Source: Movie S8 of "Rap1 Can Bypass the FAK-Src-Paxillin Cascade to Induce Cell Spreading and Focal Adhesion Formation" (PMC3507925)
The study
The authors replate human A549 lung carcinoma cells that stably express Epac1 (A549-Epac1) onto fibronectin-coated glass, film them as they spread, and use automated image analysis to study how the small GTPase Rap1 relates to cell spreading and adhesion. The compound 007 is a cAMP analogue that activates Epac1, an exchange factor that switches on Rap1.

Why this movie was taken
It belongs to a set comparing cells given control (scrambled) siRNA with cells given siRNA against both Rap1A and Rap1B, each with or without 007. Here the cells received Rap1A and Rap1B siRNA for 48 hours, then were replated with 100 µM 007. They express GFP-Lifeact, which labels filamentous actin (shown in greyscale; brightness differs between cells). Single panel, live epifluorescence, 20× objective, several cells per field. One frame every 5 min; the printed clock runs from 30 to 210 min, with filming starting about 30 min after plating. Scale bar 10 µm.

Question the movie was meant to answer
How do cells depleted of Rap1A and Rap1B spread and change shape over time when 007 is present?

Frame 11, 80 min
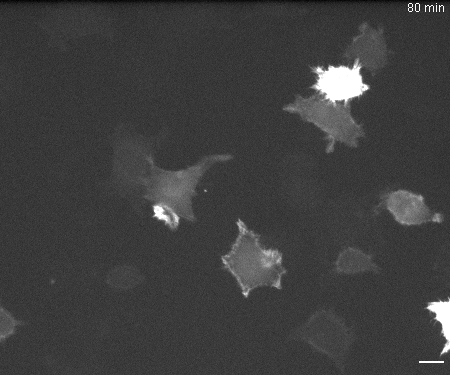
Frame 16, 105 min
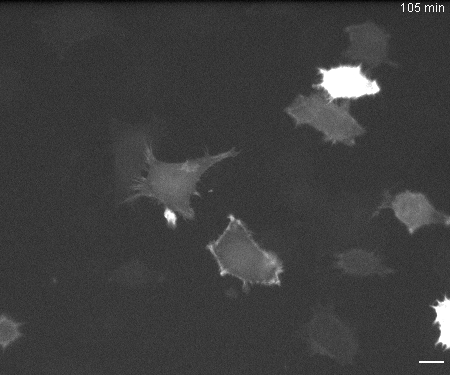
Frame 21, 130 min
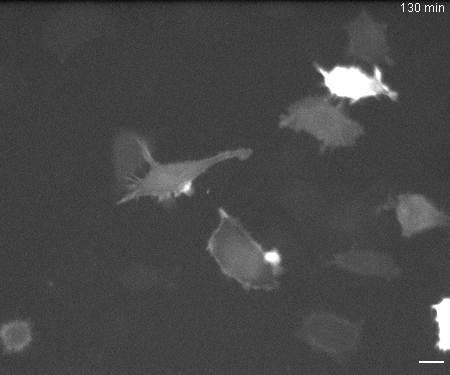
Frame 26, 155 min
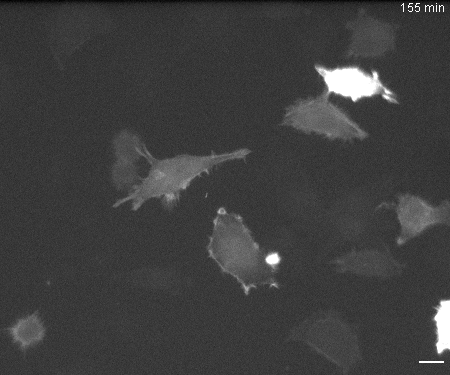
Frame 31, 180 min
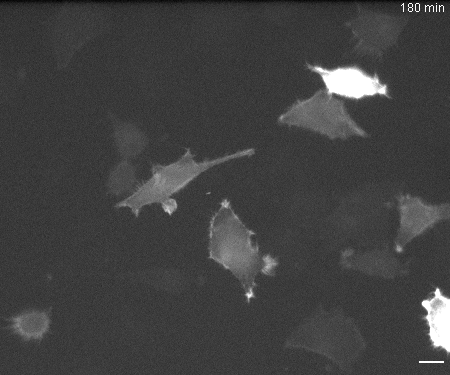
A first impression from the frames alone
A recurrent actin hot spot stays at nearly the same place on the substrate while the cell reshapes around it. Seen: the right-flank ruffle or clump returns many times from 80 to 210 min, staying within a few micrometres in the field while the cell narrows, lengthens and moves its upper end several micrometres. Small static debris shows little stage drift. At 130, 155 and 200 min the dense patch sits beyond the well-lit body, perhaps joined by thin lamella. The notes record recurrence, but position relative to the substrate is a separate clue: the site seems tied to the glass more than to the cell's axis. Inference: a persistent adhesion, a fibronectin patch or a trapped particle may keep restarting actin assembly.

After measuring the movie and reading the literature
Actin flares repeat at one cell edge
In one spreading lung cancer cell, the brightest actin flares on one side (6 of 6) came back to nearly the same spot on the glass over nearly two hours while the rest of the cell narrowed and shifted, perhaps because that piece of edge never let go.

What cannot be tested comes first: this movie carries only Lifeact in widefield every five minutes, so neither adhesion nor cause can be seen, and there is one field per condition.

The observation holds for the strongest flares. Selected automatically at four times body brightness, 6 of 6 right-flank flares between 90 and 200 min fall within 2.4 µm of one point. They scatter by 1.2 µm on the glass, against 3.1 µm from the cell centre and 2.5 µm when the long axis is followed. One debris speck limits drift to about a micrometre. The body edge beside the patch withdraws about 7 µm, leaving the flares outside it. Bright outline returns near one point in 18 of 27 frames, against 10.7 expected.

The measurements against it matter. With weaker patches included, only 8 of 13 or 12 of 19 lie near that point, and glass is no better than cell coordinates at the middle thresholds (also). The site itself drifts about 2 µm, partly with the cell. So "tied to the glass" fits the brightest flares in this cell, not every ruffle.

The simplest explanation is a piece of early spread edge that stays attached, ruffles and is left behind by the body. The kymograph shows that edge in place from the first frames, and the lower tip is fairly still as well. Attachment is inferred. A matrix patch or particle is possible but unneeded; blebbing and a site set by cell geometry remain open.

In one episode, frames 26 to 29, actin appears to move inward, form a ring and reach the opposite flank, where flares also occur in frames 33 and 36. A second cell, picked because it ruffles, also shows recurrence (9 frames against 4.3 expected), though its site first moved inward with its edge.

In the other 20x movies there was no clear repeat. Of 11 cells, 6 ruffled too little to test; of the remaining 5, one was weakly positive, one borderline and three negative. A strongly ruffling scrambled-control cell with 007 spread its clumps around its edge. Nothing here speaks to Rap1.

The paper plots spread area and shape and describes protrusion and retraction, without recurrent actin sites in the passages read. Ruffles that re-form at one position, and ruffles pinned and oscillating at a cell edge, are published. What is left is a new case of known behaviour. Fast TIRF imaging with paxillin would test the attachment.

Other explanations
1. Repeated blebs with an actin cortex at a weak site (about 12%). FOR: small rings beyond the second cell in frames 15, 18, 22, 24, 27. AGAINST: irregular, spiky shapes in many frames of the first cell. UNTESTED: 5 min sampling cannot show a bleb cycle. 
2. Fibronectin irregularity or trapped particle beneath the site (about 8%). FOR: near-fixed position. AGAINST: no particle seen; needs further special spots for the opposite flank and the second cell. UNTESTED: no substrate channel. 
3. Hot spot set by cell polarity or geometry, not by the glass (about 12%). FOR: 3x and 2.5x selections and rotated overlap (11 v 12) do not separate it. AGAINST: the brightest flares scatter twice as much in cell-and-axis coordinates (6 of 6 events). 
4. Artefact of drift, saturation or splice (about 3%). AGAINST: debris trend about 1 µm; the background step in frames 21-22 does not explain other flares.

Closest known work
NEAREST, opened: PMC5481797 (2017), circular dorsal ruffle fronts pinned at the cell edge, oscillating and outliving normal ones. PMC4289068 (Bernitt 2015, opened): dorsal ruffles re-appear periodically at the same position in small regions of fibroblasts. Same: recurrent actin at one place, including the edge. Differs: other cells, faster phase-contrast imaging; passages read do not compare glass with cell coordinates while a body retreats. Left as new: only that description, in one A549-Epac1 cell plus a partly similar second. 
PMC5436877 (opened): persistent, random or oscillatory PI3K hot spots and opposing lamellipodia in melanoma cells on fibronectin posts. 
PMC8479871 (opened): PIP3 waves pinned at the contact perimeter of Dictyostelium with actin polymerization inhibited. 
PMC3206032 (opened by keyword; abstract): adhesive ventral actin waves; no recurrence passage found. 
PMC5902610 (abstract only): recurrent polarised dorsal ruffles.

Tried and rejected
Periodicity: p=0.47 and 0.70 in the two cells, dropped. Brightest-right-of-centre tracking and 2.5-3x automatic selection do not favour glass, so the claim is restricted to the brightest flares; the 4x cut was one of four thresholds tried, uncorrected. Eight flares chosen by eye agree but are biased. First debris windows missed the specks, corrected in a check. Whole-cell hot-pixel counts were confounded by body brightness, replaced by the outline test. Late outlines reach the analysis window's left limit, which may overstate centre motion; the body-edge retreat at the patch row does not depend on it.

